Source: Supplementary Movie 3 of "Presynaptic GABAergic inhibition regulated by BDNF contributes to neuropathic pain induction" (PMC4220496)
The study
The authors examine GABA-A receptor function in mouse primary sensory (dorsal root ganglion) neurons and their central terminals in the spinal cord, and ask how nerve injury and the growth factor BDNF affect it and what this means for pain.

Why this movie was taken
It is the BDNF-treated example, to be compared with control and nerve-injured examples. The sample is a 300 µm transverse lumbosacral spinal cord slice from an adult male Advillin-GCaMP3 mouse, in which the calcium sensor GCaMP3 is expressed only in sensory neurons, so the signal comes from their afferent terminals. Two-photon imaging (920 nm) of the superficial dorsal horn, scanned at 1 Hz. Single panel; intensity appears in pseudocolour, apparently black/blue low to yellow/red high (no colour key shown). The slice was perfused in sequence with high KCl (40 mM, depolarising, with glutamate receptor blockers CPP and CNQX), GABA (1 mM), and KCl plus GABA. Switch times are not marked and no clock is printed; many file frames are duplicates. Scale bar 10 µm.

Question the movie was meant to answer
After BDNF treatment, how does calcium in the afferent terminals respond to high KCl, to GABA alone, and to the two together?

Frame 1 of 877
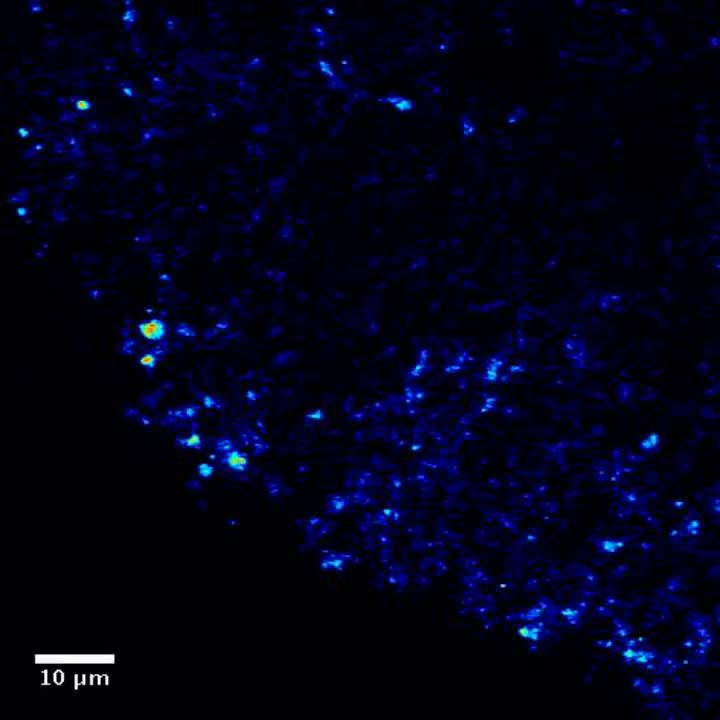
The central endings of sensory neurons lie here in the superficial dorsal horn, where pain, itch and temperature afferents synapse onto spinal neurons. Only these afferents carry GCaMP3, so the scattered puncta and short beaded strands, densest near the slice's tissue border, are probably boutons and stretches of axon, while the dark space between them holds unlabelled spinal neurons, glia and other axons. Normally, depolarisation opens a terminal's voltage-gated calcium channels, and the calcium that enters triggers transmitter release. Spinal interneurons restrain this by releasing GABA onto the terminals' GABA-A receptors. In other work, NKCC1 keeps chloride high in afferents, so chloride leaves and depolarises them, yet the membrane is shunted and sodium channels inactivate [PMC5105942]. KCl will load the terminals directly, with CPP and CNQX limiting glutamate-driven feedback; GABA alone will test whether its depolarisation admits calcium, and the combination whether it still curbs entry after BDNF.

Most terminals are faint here, with no widespread calcium rise, but this opening frame is an out-of-sequence copy from elsewhere in the recording, so it shows where the endings lie and cannot serve as their resting level. A few micrometre-scale spots near the border are much brighter, which could mean higher calcium, more sensor or damaged endings; one frame cannot separate these.

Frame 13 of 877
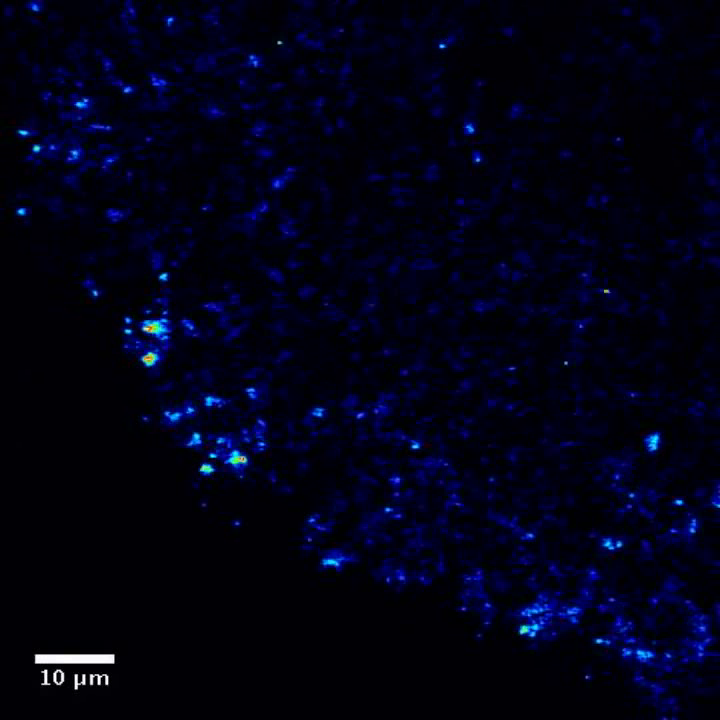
The afferent terminals rest at low, steady calcium from frame 3 to frame 13: the faint boutons only flicker within the scan noise, and no arbor or group of endings brightens together. The cluster deeper than the border, the beaded strand farther into the dorsal horn and one bright deeper ending that stood out in the opening frame are all dim from frame 3 on. That drop is not a calcium transient decaying, because the opening frame is an out-of-sequence copy from elsewhere in the recording; the true baseline begins at frame 3.

At rest the terminals' voltage-gated calcium channels are mostly closed, and pumps and exchangers hold calcium low. The brightest boutons along the border keep their signal without any stimulus, which argues against brief firing as its cause and leaves abundant sensor or chronically raised calcium. Nothing yet resembles the shared rise expected from KCl, so even a modest response should stand out.

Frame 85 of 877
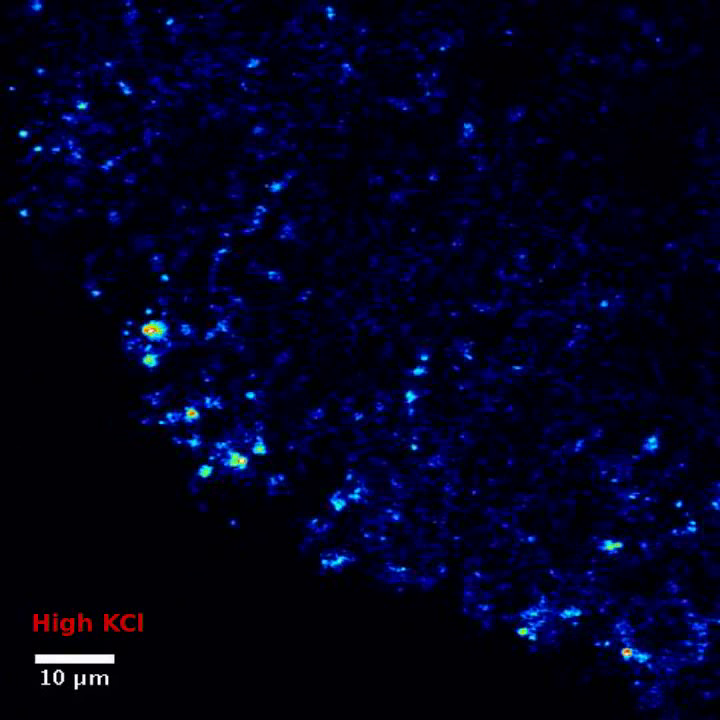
High KCl is now reaching the slice, and the afferent terminals are beginning to load with calcium, a few at a time. The label appears at about frame 61. One bouton by the tissue border jumps just before it, between frames 57 and 59, and stays high, so its own activity may have started that rise before KCl sustained it. Most terminals hold baseline through frame 73. By frame 85, a row of boutons deeper in the dorsal horn, a cluster just inside the border, several other border boutons and a thin beaded axon have all brightened. Familiar landmarks stay in place, so a large focus shift is unlikely.

Raised external potassium makes the potassium equilibrium potential less negative, depolarising the membrane and probably opening voltage-gated calcium channels. The patchy start fits gradual wash-in and differing thresholds. Boutons lighting in a row suggest that they share one axon, perhaps invaded by action potentials before KCl holds every terminal depolarised. The brightest border boutons rise by only about a fifth or less, so they may be near sensor saturation or unhealthy, although they also sit near the top of the display range.

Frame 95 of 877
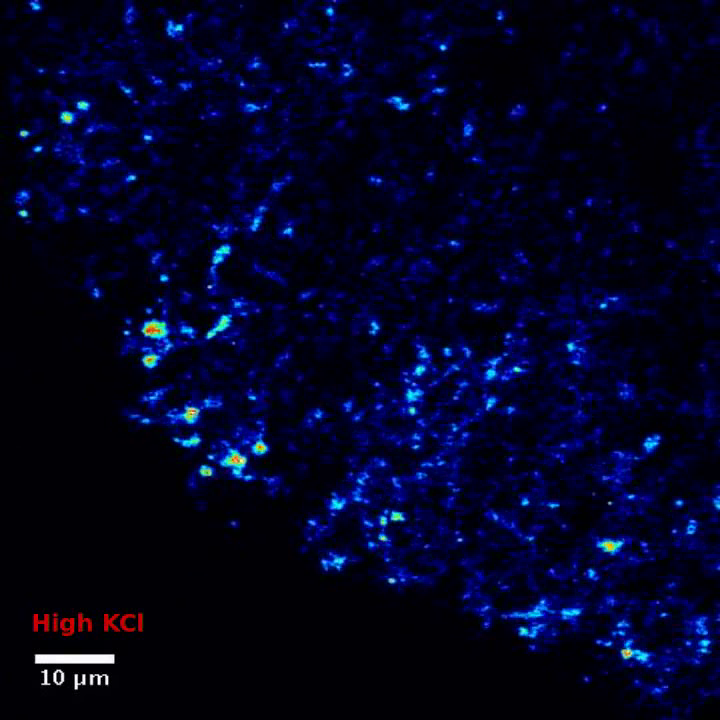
KCl is now recruiting afferent terminals by the arbor, turning the patchy onset into a broader calcium rise that is still incomplete. Between the border and the deeper bouton row, many small boutons that were near baseline brighten, first faintly and then, by frames 92 to 95, as a scattered field of beaded strands. Two axon segments inside the border brighten progressively and stay bright, as calcium would if entry through voltage-gated channels kept outpacing pumps and exchangers.

The deeper row remains elevated across successive scans. A single action potential should have faded, so sustained depolarisation or repeated firing is more likely. One of its boutons peaks around frames 88 to 92 and then dims while its neighbours stay raised, perhaps through channel inactivation or local clearance.

Much of the deepest tissue still shows little response. Incomplete wash-in, different channel complements or simply few labelled terminals could explain this. The brightest border bouton changes little, still consistent with near saturation.

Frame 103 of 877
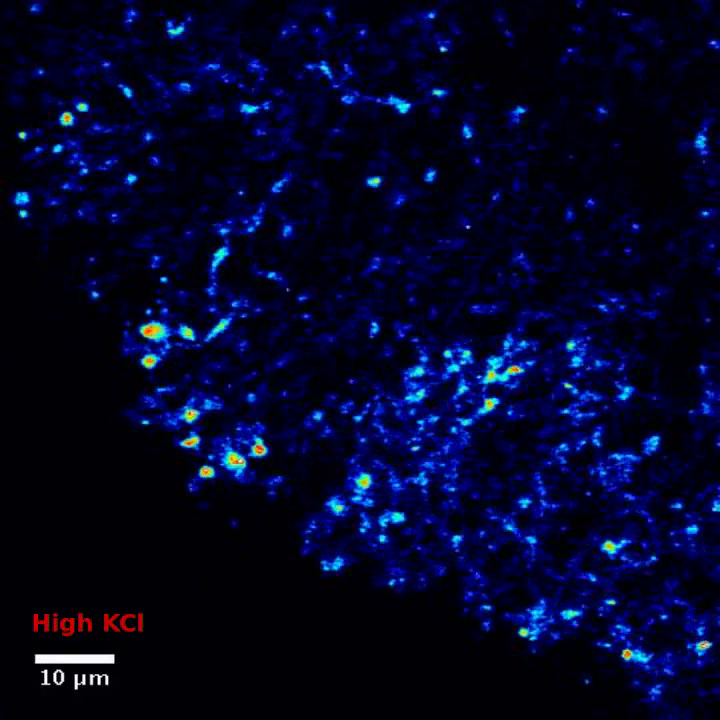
Calcium is still climbing across the afferent terminals, and the KCl response is now spreading into deeper tissue. In the field of beaded strands inside the border, three neighbouring boutons rise scan by scan, becoming among the brightest there by frame 103. Such a graded climb over several scans fits sustained calcium entry outpacing clearance as potassium accumulates, rather than one synchronous spike.

Terminals do not follow a single time course. One bouton nearer the border peaks around frame 99 and falls by frame 103, while another close by keeps rising, so local channel inactivation, clearance or brief firing probably shapes each ending.

Deeper in the horn, a thin axon and the boutons along it brighten together, and isolated boutons beyond them also appear. Late wash-in or a higher threshold therefore explains at least part of the earlier silence there. Several smaller border boutons also rise, showing that they were viable and had not saturated, while the largest still changes little.

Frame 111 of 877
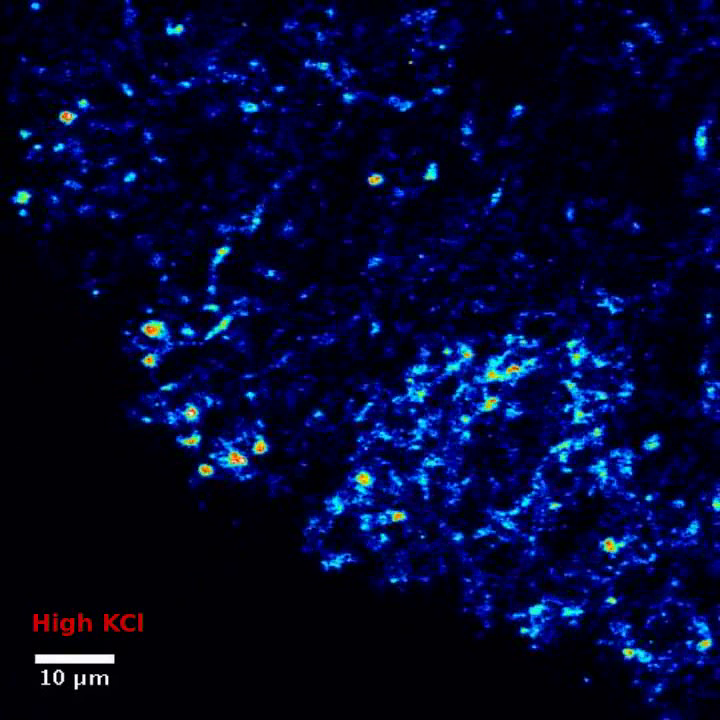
The KCl response is filling in: the afferent terminals in the field inside the border now carry raised calcium as a nearly continuous plexus. The three boutons that led this field stay high while many weaker neighbours climb towards them, as expected if potassium is still rising and pushing less excitable endings past the threshold of their calcium channels. On the field's far side, a beaded string emerges over frames 104 to 108 and persists, so probably one axon branch has been recruited along its length. One bouton near the border jumps at frame 104 and holds, whereas an isolated deeper one climbs more slowly to frame 111.

Recruitment is not uniform. The deeper thin axon that lit up earlier is already dimming, and a small border bouton fades, which suggests channel inactivation or clearance overtaking entry despite continued KCl. Dark gaps about a cell body wide remain among the terminals, probably unlabelled neurons or glia.

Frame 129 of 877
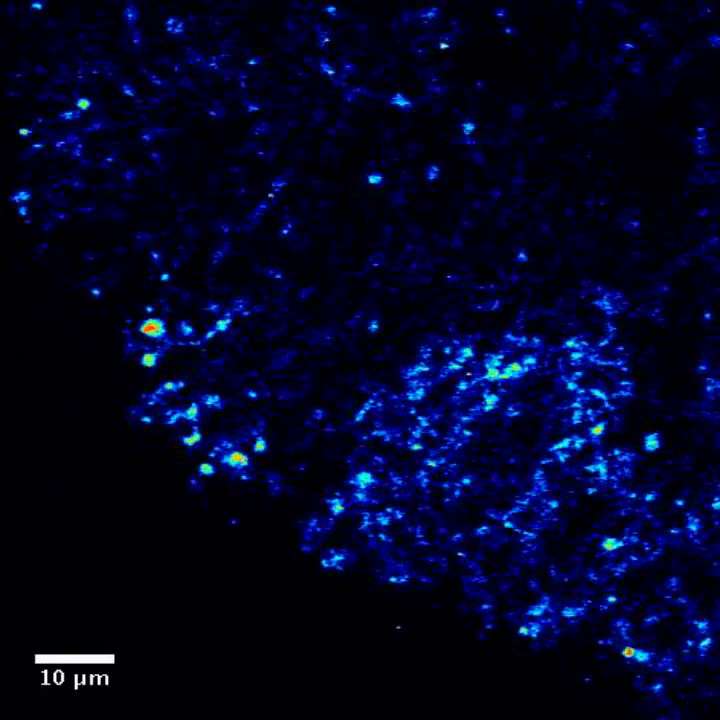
The afferent terminals pass their KCl peak and begin to unload calcium as potassium washes out. The label goes off between frames 117 and 120. Until then the plexus inside the border holds its high level, and its far-side string even strengthens to frame 117. As potassium falls the membrane should repolarise and calcium channels close, letting pumps, exchangers and perhaps mitochondria clear the load.

Clearance is staggered. The beaded axon near the border fades from about frame 120 and is almost gone by frame 129, as is one of the brightest boutons deeper along the border, while its neighbour persists. The plexus declines more slowly, then drops clearly by frame 129, yet stays well above baseline. Thin axons may clear faster because of their high surface-to-volume ratio, though uneven washout could also explain the order.

Several border boutons now dim too, so they had responded reversibly. The largest barely changes, still suggesting saturation or damage.

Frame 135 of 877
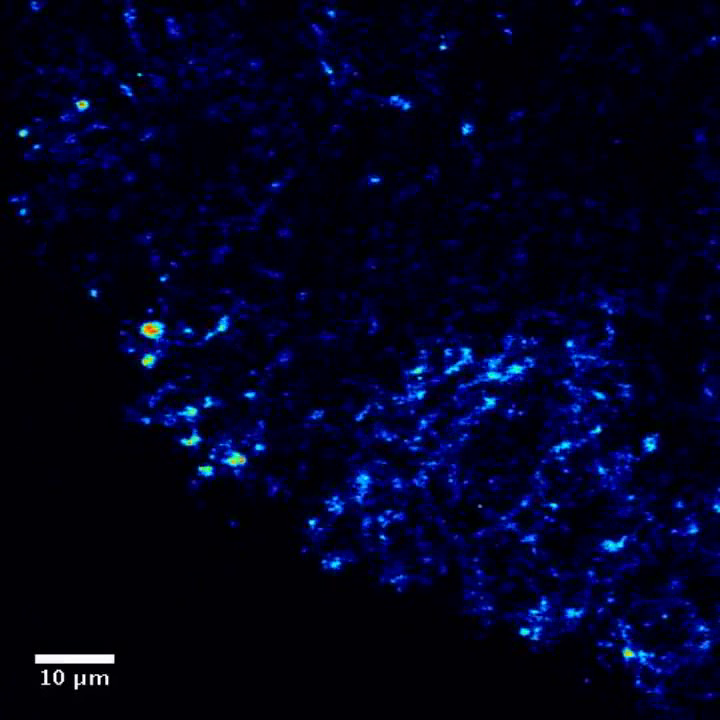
The afferent terminals keep unloading calcium. Across the plexus inside the border the signal falls steadily, from about two thirds of its KCl rise at frame 129 to about two fifths at frame 135, leaving separate boutons and short strands where the raised calcium had been nearly continuous. The far-side string, among the later branches to load, has broken into faint spots, while the early-loading cluster dims but remains the plexus's most prominent group. Endings with a higher threshold would close their calcium channels first as potassium falls, but a smaller calcium load or less sensor would look similar, and the beaded axon near the border, which loaded early, had already cleared. Recruitment order alone therefore does not set recovery.

Some isolated deeper boutons also fade. The decline is slower than GCaMP3's own decay, so residual depolarisation or slow extrusion and mitochondrial release probably sustains the remaining signal. The largest border bouton has not yet followed. It rose only modestly under KCl and lies near the top of the display range, so saturation could hide a larger change.

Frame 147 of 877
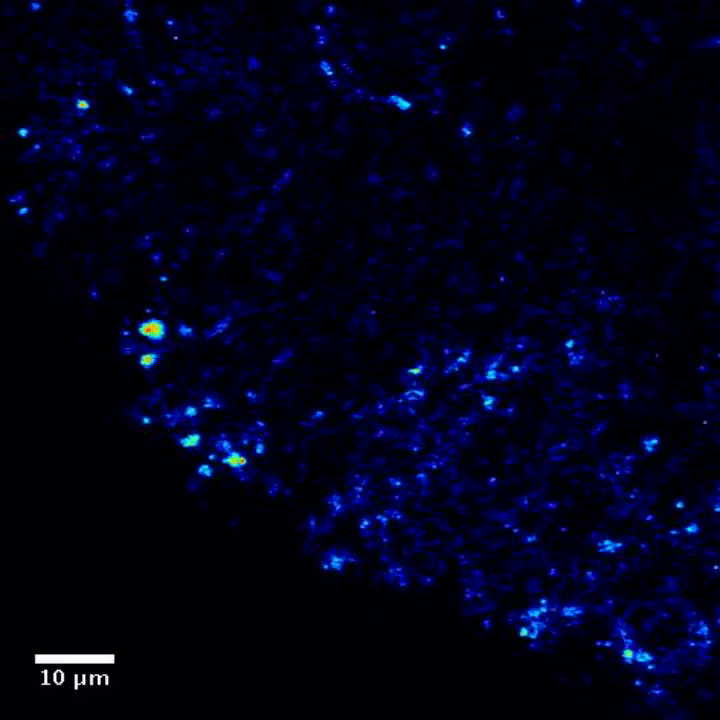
The afferent terminals are completing most of their recovery from KCl, and the fall in calcium is slowing as they approach rest. Strands across the plexus inside the border dim most between frames 135 and 141, then change little by little to frame 147, when about a fifth of the KCl rise remains, mainly in separate boutons. This decelerating course fits extrusion by pumps and exchangers, whose rate drops as calcium falls, with slow potassium washout probably stretching the tail. The far-side string is now almost lost, while a few boutons in the early-loading cluster still stand out. Across the plexus as a whole, however, early and late recruits lose half their rise within a few frames of each other, so a larger load or more sensor in those boutons may matter more than when they were recruited.

A deep ending and the faint beaded strand leading to it keep their signal while the plexus fades, so bleaching or a general focus loss is an unlikely cause. The short axon beside the largest border bouton dims, but that bouton stays bright. Since clearance continues without a new rise, nothing here yet shows a GABA response.

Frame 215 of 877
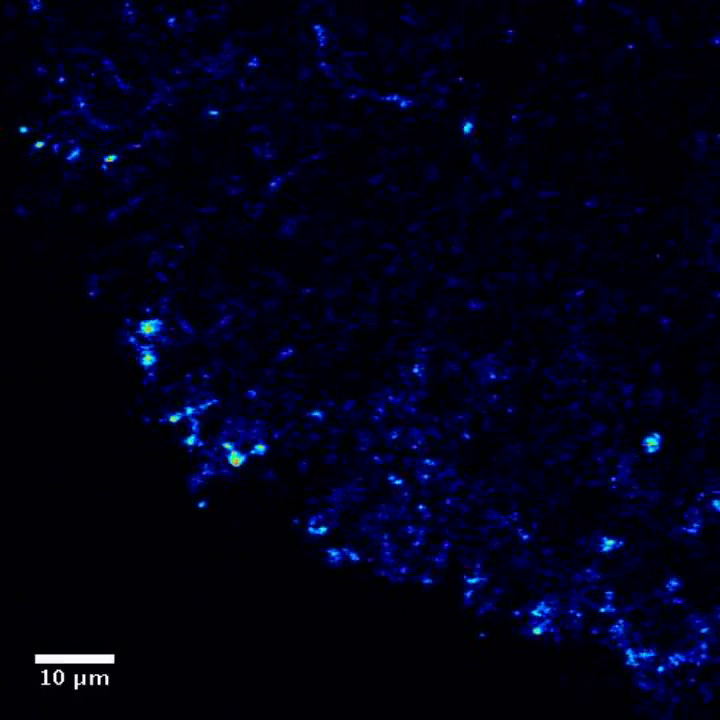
The afferent terminals finish clearing the KCl calcium load and settle near rest, with no population-wide rise to suggest a new stimulus. The early-loading cluster deep in the plexus, the last part to stand out, fades through frames 158 to 181 and then stays low, leaving scattered faint boutons. Pumps and exchangers have probably brought calcium back towards baseline, so these endings survived the strong depolarisation and should be able to report the next challenge.

One border bouton, the first to brighten around the start of KCl, returns to rest by about frame 155, then flashes abruptly at frames 177 and 195 to roughly its KCl level, fading over the next few frames while its neighbours stay quiet. That sharp rise and quick decay look like spontaneous calcium transients, probably from an action potential or short burst invading this ending.

Other changes are slower and last. Around frames 157 to 181 one bright deeper bouton fades, small ones appear near it, an isolated bouton beyond the plexus brightens and stays bright, and the largest border bouton dims by about a quarter. Opposite, lasting changes in many endings at once fit a slight focus shift better than firing.

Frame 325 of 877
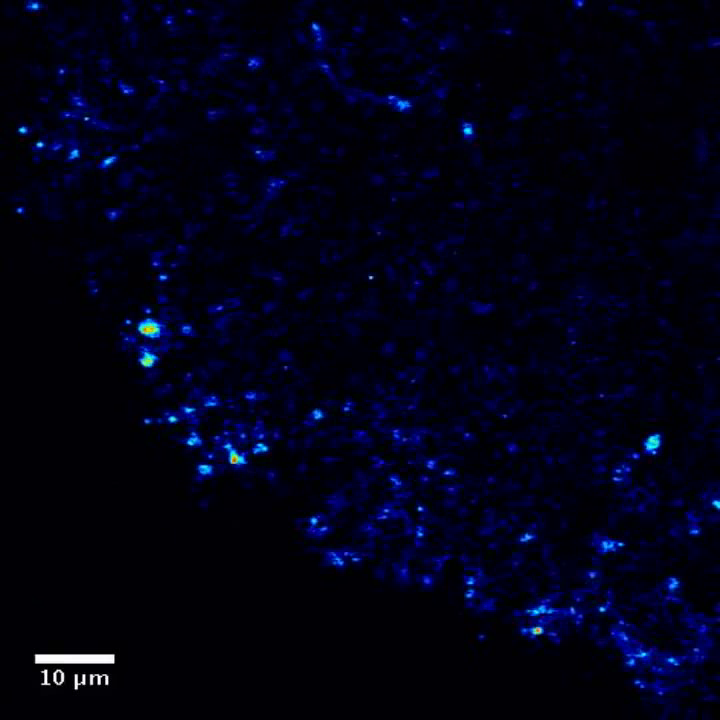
The afferent terminals stay at rest, in what looks like a recovery period between stimuli. No stimulus label is visible, and no arbor or group of boutons rises together, so these frames give no sign yet of a GABA response and should not be read as a failure to respond to GABA.

The exception is the border bouton that flashed earlier. It jumps again at frames 277 and 291, to around twice its resting signal, and is back near rest within a few frames, while endings beside it do not change. These are probably spontaneous calcium transients in one excitable ending. In other work, afferent terminals can be depolarised by spinal neurons and fire action potentials themselves [PMC12206439], but a leaky or damaged ending could do the same.

The plexus inside the border thins slightly further, with its deepest puncta almost lost by frame 325. Late calcium extrusion could explain this, as could slow bleaching or drift. With KCl gone, most terminals have probably repolarised and closed their voltage-gated calcium channels. This low, stable level gives a usable baseline: even a modest calcium entry driven by GABA should stand out against it.

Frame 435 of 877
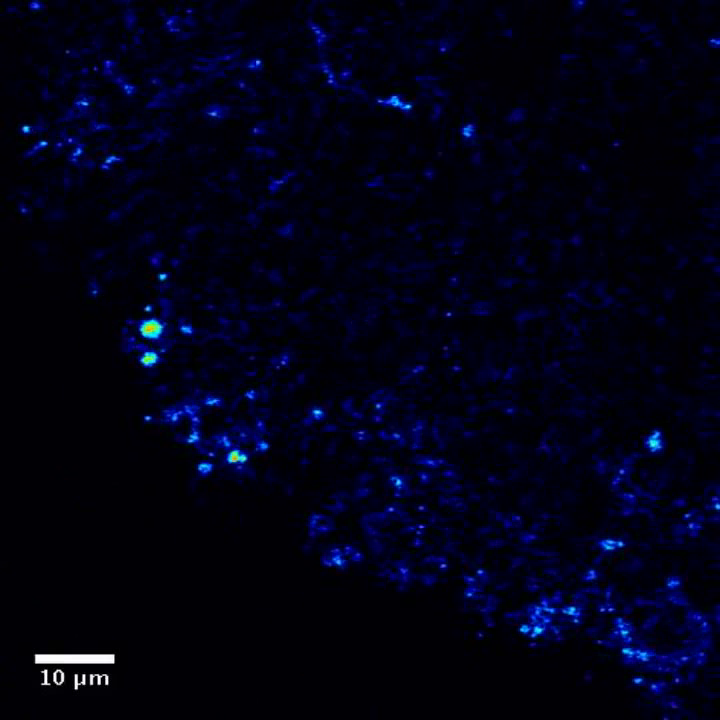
GABA has now been applied alone, and the afferent terminals show no clear shared calcium rise. Its label is present from about frame 363 to 405, yet the border endings, the plexus and the deeper beaded axon stay close to their earlier levels. The plexus mean is higher by only about 2% of its KCl response. That small rise begins before the label and is little larger than resting fluctuation, so it cannot be credited to GABA. KCl recruited groups of boutons within a few tens of frames of its own label, so a comparable GABA response should have shown here.

If GABA-A receptors opened, the chloride efflux probably depolarised the terminals too little to open many calcium channels, or shunted and inactivated them. Weak receptor currents after BDNF, or rapid desensitisation at 1 mM, would look the same. Silence therefore does not show whether inhibition is intact; KCl plus GABA must test that.

Around frames 429 to 433 some endings dim, including an isolated bouton beyond the plexus, while a deeper one brightens. These opposite changes start only after the label has gone and last, so a slight focus shift is likelier than a late effect of GABA.

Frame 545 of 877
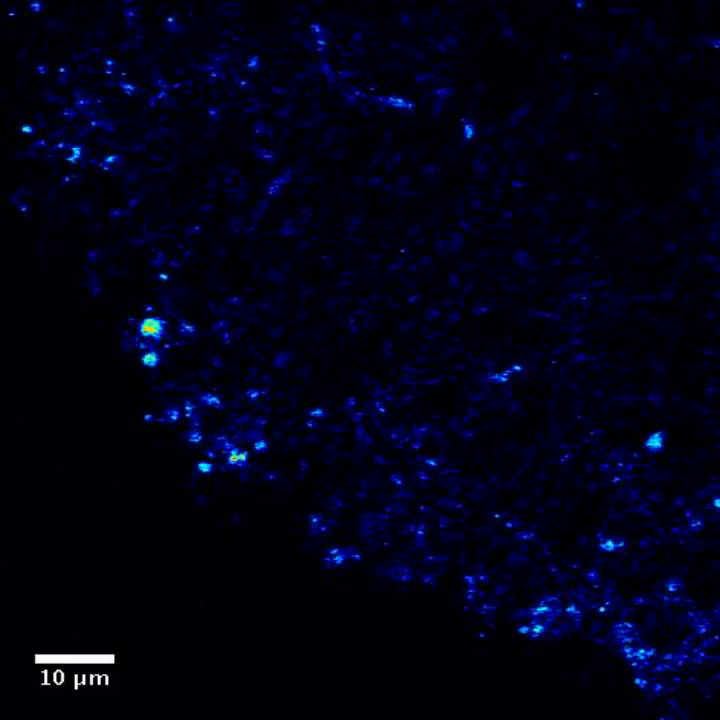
The afferent terminals remain near resting calcium after GABA, with no delayed or rebound rise across the population. No stimulus label is visible, so this is probably a second recovery period. The border endings, the plexus and the deeper beaded axon only flicker around their earlier levels. That makes a slow GABA-driven calcium load unlikely, and the terminals are entering the next challenge from a low baseline.

One exception is a short strand with two or three beads in the otherwise quiet tissue deep to the plexus. It appears abruptly between frames 491 and 493 and is still there at frame 545. Within the next few frames an isolated bouton beyond the plexus also brightens, while another deeper ending dims, and these levels persist. A single spike's calcium would clear quickly and would not dim other endings, so a slight focus shift probably brought this branch into view. It is not a population response.

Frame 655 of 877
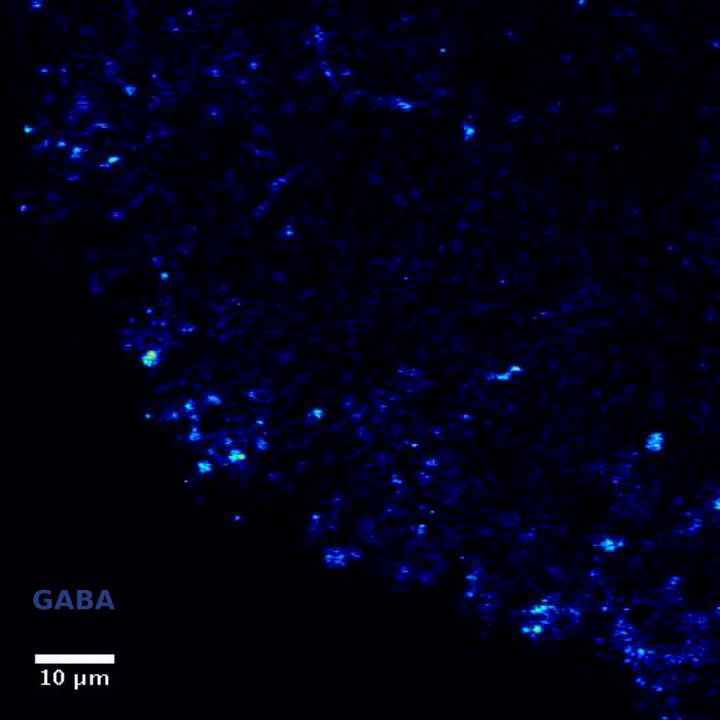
GABA is back on the afferent terminals, and again they show no clear shared calcium rise. The label appears at about frame 633, yet through 655 the plexus, the deeper beaded axon and most border endings keep nearly their resting levels. This repeats the earlier silence, so GABA alone probably does not depolarise these terminals enough to open many calcium channels. With no KCl label yet, this may be a lead-in to the combined test, and the silence still does not show how well GABA inhibits.

One border bouton, the one that flashed during the first recovery, jumps at frames 603 and 625 and fades within a few frames each time. Both events come before the GABA label, so they fit continuing spontaneous activity.

The largest border bouton begins to dim at about frame 639 and is gone by 653, while the ending beside it persists. Several other endings step up or down from about frame 637, and the short deep strand, which had slowly faded, returns. A focus shift probably explains these changes and may contribute to the bouton's loss. It may instead have been a damaged ending that ruptured and lost its sensor; a GABA effect on one bouton is unlikely.

